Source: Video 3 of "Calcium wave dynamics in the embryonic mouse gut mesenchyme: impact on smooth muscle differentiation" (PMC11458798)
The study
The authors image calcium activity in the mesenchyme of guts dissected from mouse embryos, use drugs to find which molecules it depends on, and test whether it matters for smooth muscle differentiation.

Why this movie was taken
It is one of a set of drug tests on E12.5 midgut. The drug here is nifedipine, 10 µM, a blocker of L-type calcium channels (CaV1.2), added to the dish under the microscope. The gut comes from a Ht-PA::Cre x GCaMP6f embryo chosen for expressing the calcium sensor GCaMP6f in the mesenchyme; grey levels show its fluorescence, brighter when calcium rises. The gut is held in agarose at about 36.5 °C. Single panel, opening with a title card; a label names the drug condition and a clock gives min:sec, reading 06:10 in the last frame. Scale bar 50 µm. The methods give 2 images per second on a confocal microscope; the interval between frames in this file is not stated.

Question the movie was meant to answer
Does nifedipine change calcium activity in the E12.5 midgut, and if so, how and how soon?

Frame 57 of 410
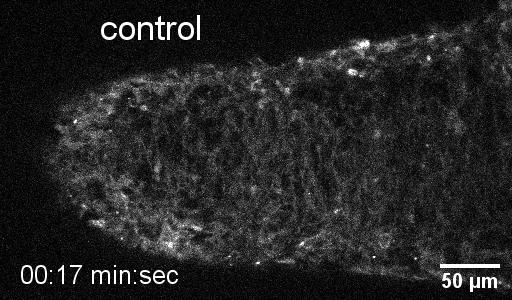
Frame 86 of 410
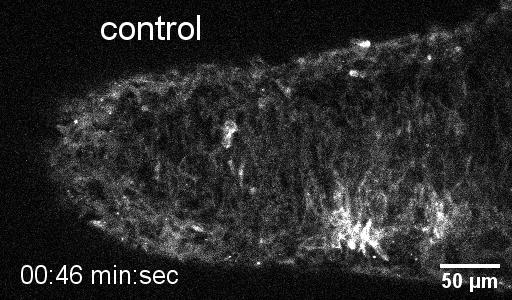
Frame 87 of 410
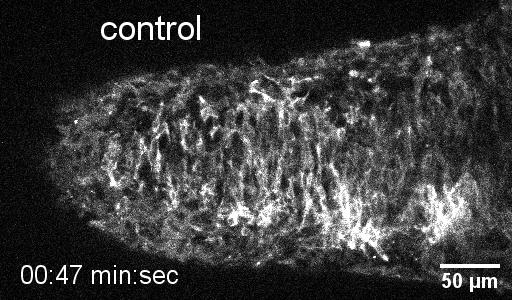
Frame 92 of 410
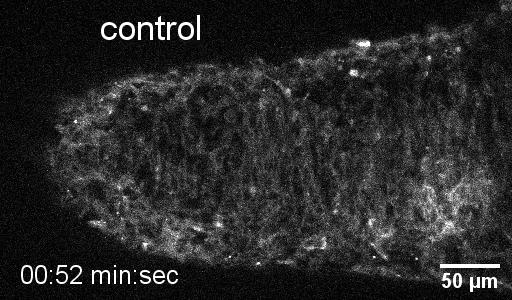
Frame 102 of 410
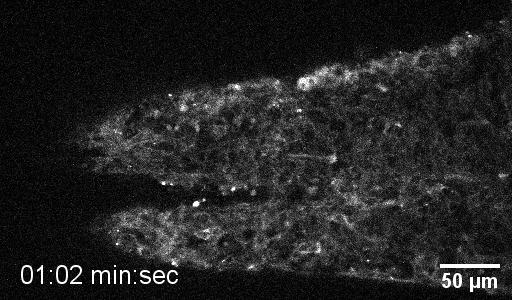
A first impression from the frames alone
Rounded cells flash after the wave front has passed, as if they follow rather than carry it. Frames: rounded cells light at 13-14 s and 48-49 s in control and at 178 s and 268-270 s under nifedipine, about 1-2 s after the surrounding rise and often when neighbours are falling. Some fire at the same place in two waves. The flashes stay strong while the surrounding wave is weak. Inference: this is a second cell class (crest-derived, immune or another mesenchymal type) driven by a released messenger or by stretch, with calcium that depends less on L-type entry. Ht-PA::Cre usually labels neural crest, so crest identity is possible even in this mesenchyme-positive embryo.

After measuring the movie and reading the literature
Some round cells flash just after calcium waves
In one fetal mouse gut, some scattered round cells flash with calcium about a second after the tissue around them begins to rise (16 of 25 wave-linked round flashes under nifedipine were more than half a second late and none clearly early), but bright cells of other shapes do this too and two other guts did not clearly repeat it.

The first reader saw round cells flash after the calcium wave in E12.5 gut. First, what stands against it: two other E12.5 guts did not clearly repeat it. Round cells in the Video 6 control and in Video 1 had median lags of zero (p=0.34 and 0.06), with 12% and 11% of them early. Cell markers, trigger blocks and faster imaging cannot be had from these files.

In the main movie the flashes are real. Compact discs about 10 um wide brighten, mostly by 100-200 grey levels, for two or three seconds and fade in place, at the frames named.

Timing was compared with the ring of tissue around each cell. Under nifedipine, 16 of 25 round flashes were more than half a second late and none clearly early (median 0.83 s); 12 of 40 non-round flashes were late and four early (median 0.05 s). In control, 8 of 16 round flashes were late and the rest in step. Of 42 round flashes under nifedipine, 22 began within two seconds after a wave onset; 5,000 shifted series never gave more than 16. Twenty did not, and several cells also flash alone. Pasting a real flash into wave frames showed that early round cells would be found every time under nifedipine and 78% of the time in control.

Three measurements narrow the claim. Non-round cells also prefer one second after onset (15 against 6; round 17 against 3), so lateness does not belong to round cells alone. One wave, at 241, lies on my window edge and its same-frame events were dropped; adding every candidate back gives 17 against 9 at worst, and one named cell was in step with that wave. The lag is one frame.

Flash height stays near 100 grey levels while the surround goes from 33 to 13. Because flashes were chosen by threshold and the focus moved between conditions, resistance of a given cell to nifedipine is not shown. Fig 4b plots zero waves, yet the trace in Fig 4a keeps small bumps, as this movie does.

Who these cells are is untested. Crest cells fit by drug profile (PMC12876838), but the authors call them unlabelled here and in Video 8 they form a net. Weakly coupled mesenchyme, ectopically labelled immune or vessel cells, and dividing cells remain. A messenger or stretch is a guess.

What I read of the paper does not describe the delay, and no matching report was found. What is new is narrow: in one gut, some discrete cells follow the wave by about a second.

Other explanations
1) Ordinary mesenchyme/muscle cells, end-on or weakly coupled, reaching threshold late (0.35). For: lateness also in non-round cells (15 at +1 vs 6 at 0); waves need gap junctions. Against: large flashes in a weak surround.
2) Neural-crest cells labelled in a mixed embryo (0.25). For: crest calcium at E11.5 is not significantly altered by nifedipine and ATP can drive it (PMC12876838); a sister paper with the same cross sees muscle label in ~20% of embryos (the passage is cut, so whether crest cells were labelled as well is not certain). Against: the source says crest cells are unlabelled in these guts; crest cells in Video 8 form a connected net, these are isolated.
3) Immune, vessel or interstitial cells through ectopic Cre (0.2). No marker evidence; only vessel-like outlines in Video 4.
4) Cells rounded for division (0.15). For: some discs fill evenly, e.g. (93,290). Against: others keep a darker centre, e.g. (241,293).
5) Early round cells hidden by the wave: rejected under nifedipine, minor but present in control (78% recovery).
6) Chance timing: rejected, with the reservation that only six waves set the null.
7) Movement into focus: unlikely, discs appear and fade in place. Stretch as trigger is untested.

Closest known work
Nearest opened: PMC12876838. Same: single-cell calcium transients in embryonic mouse gut that persist in nifedipine (crest cells, E11.5; T-type channels and IP3-gated stores; ATP can evoke waves). Differs: crest-labelled guts, and nothing on timing to a muscle wave in the passages read. What is left as new: the roughly 1 s delay of discrete cells to the mesenchymal wave, in one gut.
PMC11363105 (opened): same cross, enteric neurons respond to stretch from E14.5; later stage.
PMC11458798 (opened): the waves themselves.
PMC12373395 (abstract): chick organoid with interstitial and muscle calcium.
PMC7806270 (abstract): adult interstitial cells pace muscle, so lead rather than follow.
Hao et al. 2017: seen only as cited in a check.

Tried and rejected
Detection over the whole nifedipine section was swamped by focus drift; stable windows used instead. Chance timing rejected. Hidden early cells rejected under nifedipine. Division as a general explanation weakened. Round shape as the marker of late cells: not upheld by onset counts, though median lags differ. Replication in Videos 1 and 6 not obtained. Literature searches gave no matching report.

